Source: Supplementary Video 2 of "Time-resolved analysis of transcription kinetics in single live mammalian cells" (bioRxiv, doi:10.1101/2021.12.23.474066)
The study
The authors image fluorescently labelled mRNA in live mouse embryonic fibroblasts (MEFs) from two knock-in mice (β-actin with MS2 stem-loops, Arc with PP7 stem-loops) and fit the brightness of transcription sites over time to estimate rates of initiation, elongation and termination.

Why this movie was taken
It is the example recording of the Arc gene. The immortalised, homozygous Arc-PBS MEFs carry 24 PP7 binding sites in the Arc 3' UTR and express PP7 coat protein fused to GFP (stdPCP-stdGFP), with a nuclear localisation sequence. Free GFP fills the nucleus; several nascent Arc RNAs at one gene copy would appear as a bright nuclear spot. Cells were starved 15-20 h, then given 15% serum on the microscope; no inhibitor is mentioned for this movie. One greyscale wide-field panel, maximum projection of z-stacks (0.5 µm steps, 6 µm total), 37 °C, one stack every 8 s for about 67 min; played at 30 fps. Scale bar 10 µm. No clock is printed.

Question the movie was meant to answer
Does Arc transcription become visible in the nucleus after serum, and if so where, when and how does it vary over time?

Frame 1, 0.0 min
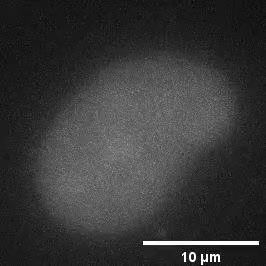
The system is the nucleus of one starved fibroblast, ready to respond to serum. Arc is an immediate-early gene: in other work, serum acts on fibroblasts through ERK and Rho-actin signalling to serum response factor and its pre-existing partners (PMC4018493), and in neurons the Arc promoter depends on such a serum response element (PMC5458472). RNA polymerase II can therefore probably start on Arc within minutes, without new protein synthesis. Here each Arc transcript carries 24 PP7 hairpins in its 3' UTR, which bind stdPCP-stdGFP as they emerge from the polymerase. Because the hairpins lie near the gene's end, an RNA lights up only late in elongation and stays at the locus until it is cleaved and released. Spot brightness therefore reports how many near-complete RNAs sit on one gene copy, and its rise and fall reflect initiation, elongation and termination. The cells are homozygous, so at least two copies could light up independently.

At this moment Arc shows no detectable transcription. The coat protein, held in the nucleus by its localisation signal, fills an oval about 20 µm long, indented on one side, with only a faint mottle and no compact spot above it. The gene is probably silent or barely active, though one or two nascent RNAs could hide in the free GFP.

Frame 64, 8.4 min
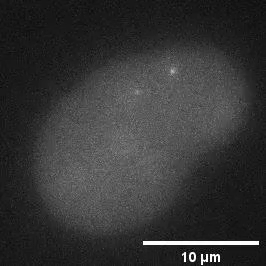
Serum has probably switched Arc on. RNA polymerase II is now making RNA at two gene copies. Arc stays undetectable for about 5 min. A compact stdPCP-stdGFP spot then emerges in one lobe of the nucleus, is clear by 6.9 min and keeps brightening in nearly the same place to 8.4 min, as expected for an RNA cluster tethered to chromatin rather than freely diffusing mRNA. Its growth means that PP7-bearing RNAs are arriving faster than they are cleaved and released.

A fainter site, about 3.6 µm away in projection, appears just after 7 min. It has held its position for more than a minute while brightening, so it is probably another allele starting about 2 min later rather than a single released mRNA. Both copies see the same serum signal, so their offset points to chance steps at each promoter. Arc is only about 3.5 kb, which at typical elongation rates takes a minute or two, so if serum arrived near the start, most of the silent period probably reflects signalling and promoter activation.

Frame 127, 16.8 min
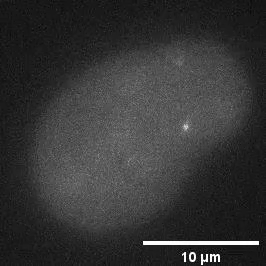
Arc is firing from four gene copies, each on its own schedule but in one loosely shared first wave. The first copy is at full strength from about 9 to 14 min. The second peaks near 9.7 min. A third, deeper in the nucleus, emerges just after 9 min and peaks around 13.5 min. A fourth, near the indentation, appears by 13 min and is now the brightest. All four are visible together from about 13 to 15 min, 4-9 µm apart, too far for sister chromatids, so the cell is probably near-tetraploid; other work describes MEFs as typically tetraploid, with up to four sites of another serum-induced gene, Egr1 (PMC13197786).

The early copies are shutting down: the second is lost around 16 min, the third is nearly undetectable now, and the first is weak. Bleaching cannot explain this while the fourth brightens. Initiation has probably stopped or slowed at each promoter, and the remaining RNAs are being finished and released. The second copy was visible for about 9 min and the first has been for nearly 12, probably longer than one RNA's residence, implying repeated initiation. The staggered starts and ends within one nucleus point to allele-specific promoter switching after a common trigger.

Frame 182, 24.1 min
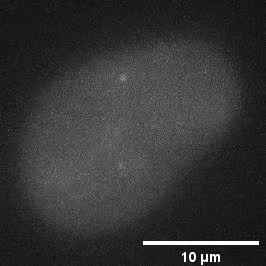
Arc output is passing from one gene copy to another as promoters shut off and two restart. The copy near the indentation stays bright to about 19 min, fades to a weak spot by 21.7 min and is lost by about 23 min. With initiation stopped, loss of stdPCP-stdGFP reflects the last RNAs being completed, cleaved and released, so they probably leave within about 3 min. The first copy's faint signal goes by about 20 min.

Meanwhile a site near the opposite nuclear edge reappears just after 18 min, peaks around 21.5 min and is already weakening. Its direction and distance from the other copies match the second copy's earlier place, so this is almost certainly the second copy firing again after only about 2 min of silence. Its peak is roughly 1.5 times its first one, so its second burst holds more nascent RNAs. At the third copy's place a faint spot has stayed put from about 22 to 24.1 min, brightening slightly: a weak restart, about 3 min after its first burst died away.

Such re-firing means these promoters pause rather than close permanently, while serum remains present.

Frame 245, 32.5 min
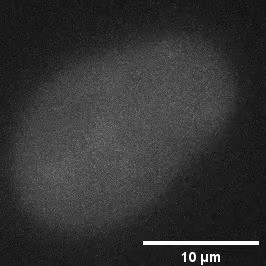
Arc transcription has thinned to one gene copy firing at a time and is now close to silent. The second copy's repeat burst fades out by about 26.5 min. The third copy's weak signal also stays in place, dimming until about 27 min; some 5 min at one locus marks it as a real but sparse burst, probably only a few RNAs at once.

A site in the narrower lobe emerges as these two die away, is visible by 26.9 min, peaks near 28.7 min, dips around 30 min, recovers by 31 min and is faint at 32.5 min. It has the first copy's earlier distance and direction from the third, so this is very probably the first copy re-firing after 6-7 quiet minutes. It stays visible for about 6 min, half as long as its first burst, and reaches less than half the brightness, more than the modest dimming of the coat-protein pool can explain. The promoter probably loaded fewer polymerases, in two short runs.

The nuclear stdPCP-stdGFP pool remains, so loss of coat protein does not explain the quiet. Serum-induced immediate-early transcription is typically transient in other work; fading ERK or SRF activity could be lengthening the pauses here, though chance could also produce this lull.

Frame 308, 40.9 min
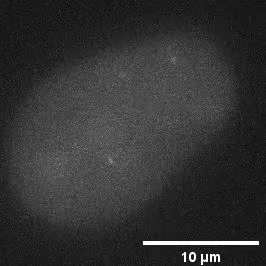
Arc promoters are firing again, so the lull was a pause rather than a shutdown. Only a trace at the first copy's site persists to about 34.5 min, perhaps one or a few RNAs. The copy near the nuclear edge, the second by position, returns at about 35 min after 8-9 quiet minutes, holds a modest level to about 38.5 min and then dwindles to a trace. The narrow-lobe copy, very probably the first, restarts at about 36 min. It stays modest until 36.8 min, roughly triples in brightness to peak just after 38 min, then weakens by 40.9 min. So steep a rise suggests several closely spaced polymerases reaching the 3′ UTR together.

As both fade, a compact spot emerges in the nuclear interior at about 40 min and has grown in one place for a minute by 40.9 min. It sits where the third copy was, so this is probably that copy re-firing after about 13 quiet minutes. A freely released mRNA would not be expected to stay put and brighten.

Renewed firing makes a final shut-off of serum signalling at 32.5 min unlikely, and favours chance promoter closure. The unequal pauses within one nucleus fit local, random reactivation, although weaker signalling could still make bursts rarer.

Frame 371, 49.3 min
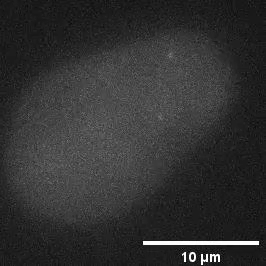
Arc keeps bursting from different gene copies as one promoter closes and others resume. The interior copy, probably the third, peaks at 42.4 min, weakens steadily and leaves only a trace by 46.5-47 min. About 7 min in one place confirms a transcription site. Its quick rise, under 3 min, and slower decline suggest a short run of initiations, followed by completion and release of the remaining RNAs. The second copy's last trace is lost by about 42 min.

A site on the indented side appears at about 43 min and stays faint and uneven to 49.3 min, strongest near 47 min. By position it is the fourth copy, reactivated after roughly 20 quiet minutes. Even allowing for dimming of the coat-protein pool, it holds less than a third of its early peak, so initiation is sparse rather than a tight convoy of polymerases.

The narrow-lobe copy, probably the first, sinks close to the detection limit at 42.4 min, is weakly visible around 44-45 min, sinks again near 47 min and is clear again at 49.3 min. Its promoter may be firing occasional polymerases rather than closing fully. Arc therefore remains inducible, with pauses of minutes to tens of minutes.

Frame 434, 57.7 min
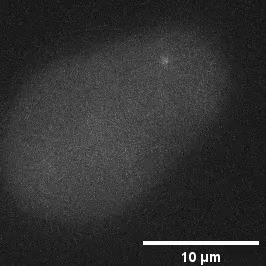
Arc transcription has narrowed to one gene copy, which first initiates sparsely and then enters a stronger burst. The narrow-lobe copy, probably the first, stays weak but visible from 49.3 to about 53.6 min, dimmest near 52.8 min, then climbs from about 54 min to its peak at 57-57.7 min. It keeps its place as the nucleus shifts slightly, as a chromatin-tethered locus should. With no clear dark gap, this looks like a promoter firing single, spaced polymerases and then picking up speed, so that nascent RNAs accumulate faster than they are released. Allowing for the dimmer coat-protein pool, this peak approaches the copy's early one.

The fourth copy fades to a trace by 50.6 min and is lost by about 54 min, consistent with its few RNAs being released without replacement. The strong burst at the first copy makes bleaching a poorer explanation for its weakness. Nearly an hour after the recording began, Arc promoters can still fire strongly, but rarely together.

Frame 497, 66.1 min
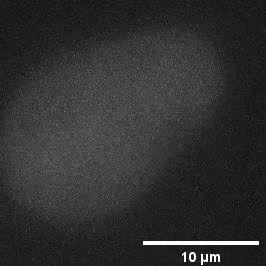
Arc's last visible bursts are ending, and the nucleus enters a state with no detectable transcription. The narrow-lobe copy, probably the first, stays bright to about 60 min, drops sharply by 61 min, leaves a trace past 62 min and is lost by 63.3 min. Initiation has probably stopped, so the last RNAs are cleaved and released over roughly 3 min, much as in the earlier shutdowns. Its strong phase, from about 54 to 61 min, lasted about 7 min.

A second, fainter site shows in the broader half of the nucleus from about 58 to 62 min, strongest near 60 min and nearly 10 µm from the first. Its direction and distance from the first copy fit the third copy, not the fourth. Staying in place for 4 min makes it a brief, sparse re-firing after about 11 quiet minutes rather than a released mRNA.

No site is convincing from 63.3 to 66.1 min, while the nuclear stdPCP-stdGFP pool persists, about 40% dimmer than at the start. Around 33-35 min one copy still held a trace, so this is the first clear stretch without any site since firing began. It may be another pause by chance; fading serum signalling could equally be making bursts rarer, and the movie ends too soon to tell.

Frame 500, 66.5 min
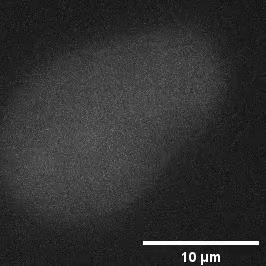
Arc remains without detectable transcription at every gene copy, and nothing changes over these last 25 seconds or so. The stdPCP-stdGFP pool still fills the nucleus and no compact spot rises above it, so the silence now spans about 3.5 min since the narrow-lobe copy was lost. Single copies have paused for longer than that, so it is too short to separate another chance lull from fading serum signalling. One or two nascent RNAs could still hide in the free coat protein, and polymerases that have not yet reached the 3′ UTR would be invisible, so a new burst could already have begun.

Over the hour, Arc became visible about 5 min after the recording began, probably in response to serum. Four gene copies started within about 8 min of each other, then fired in separate bursts of minutes, and their later timing diverged: the second copy has been silent for the last 25 min, while the first was active for most of that time. This suggests that serum triggers a loosely shared first wave and then permits firing while chance events at each promoter set its timing.

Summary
Arc is an immediate-early gene that serum can switch on without new protein synthesis. Its transcripts bind stdPCP-stdGFP once the polymerase has copied the 3′ UTR hairpins, so a nuclear spot reports several near-complete RNAs held at one gene copy, and its loss reports their release without replacement.

This nucleus showed no site for about 5 min. Four copies then came on at about 5, 7, 9 and 13 min, and all four were visible together from about 13 to 15 min. These first bursts were visible for roughly 9-14 min and ended separately. The second copy re-fired from about 18 min, more strongly than before, and the third weakly from 22 min. Output thinned to a trace at 33-35 min, then resumed from 35 min at probably all four copies in turn, mostly more weakly. The narrow-lobe copy was visible almost without a break from 36 to 63 min, with a last strong burst from 54 to 61 min; the third copy fired weakly from 58 to 62 min. No site was convincing from 63.3 to 66.5 min, the first clear nucleus-wide silence since onset. The most likely mechanism is serum triggering a loosely shared first wave and then permitting initiation while each promoter switches on and off by chance.

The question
Partly answered. Arc transcription does become visible: the nucleus has no spot at 0.0 min and a clear one by 6.9 min. It appears at four loci, 4-10 µm apart, that keep their places relative to one another: all lit at 14 min, one bright near the indentation at 16.8 min, and a bright interior one with a weaker narrow-lobe one at 40.9 min. It varies as bursts of minutes separated by pauses from about 2 to 20 min, including a strong burst at 57.7 min and silence at 66.5 min. Serum as the cause is not shown, because there is no unstimulated control and the exact time of addition is not given. One cell cannot show what is typical, weak activity could hide in free coat protein, and the coat-protein signal fell by about 40%, which makes late bursts look weaker than they were.

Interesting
1. The nucleus probably holds four Arc copies, suggesting near-tetraploidy. I am confident of four separate sites, since they coexist too far apart for sister chromatids, and other work describes MEFs as typically tetraploid with up to four sites of Egr1 after serum (PMC13197786). A fifth, silent copy cannot be excluded. DNA FISH for Arc in the same cell after imaging would count them.

2. Gene copies sharing one serum signal start within about 8 min of each other but then drift out of step. This could mean a shared trigger sets the first burst and local promoter switching sets the later ones. I am moderately confident, though few bursts were seen. Cross-correlating copies across many cells, early and late, with an ERK activity reporter, would separate local from shared control.

3. The narrow-lobe copy was active through most of the last half hour, while the second copy, strongest at 21.5 min, was silent after about 42 min and the copy near the indentation returned only weakly. Some copies may retain promoter memory or a favourable chromatin setting. My confidence is low, as chance could produce this in one cell. Bleach-corrected tracking of many cells, with and without SRF or enhancer perturbation, would test whether recently active copies re-fire sooner.

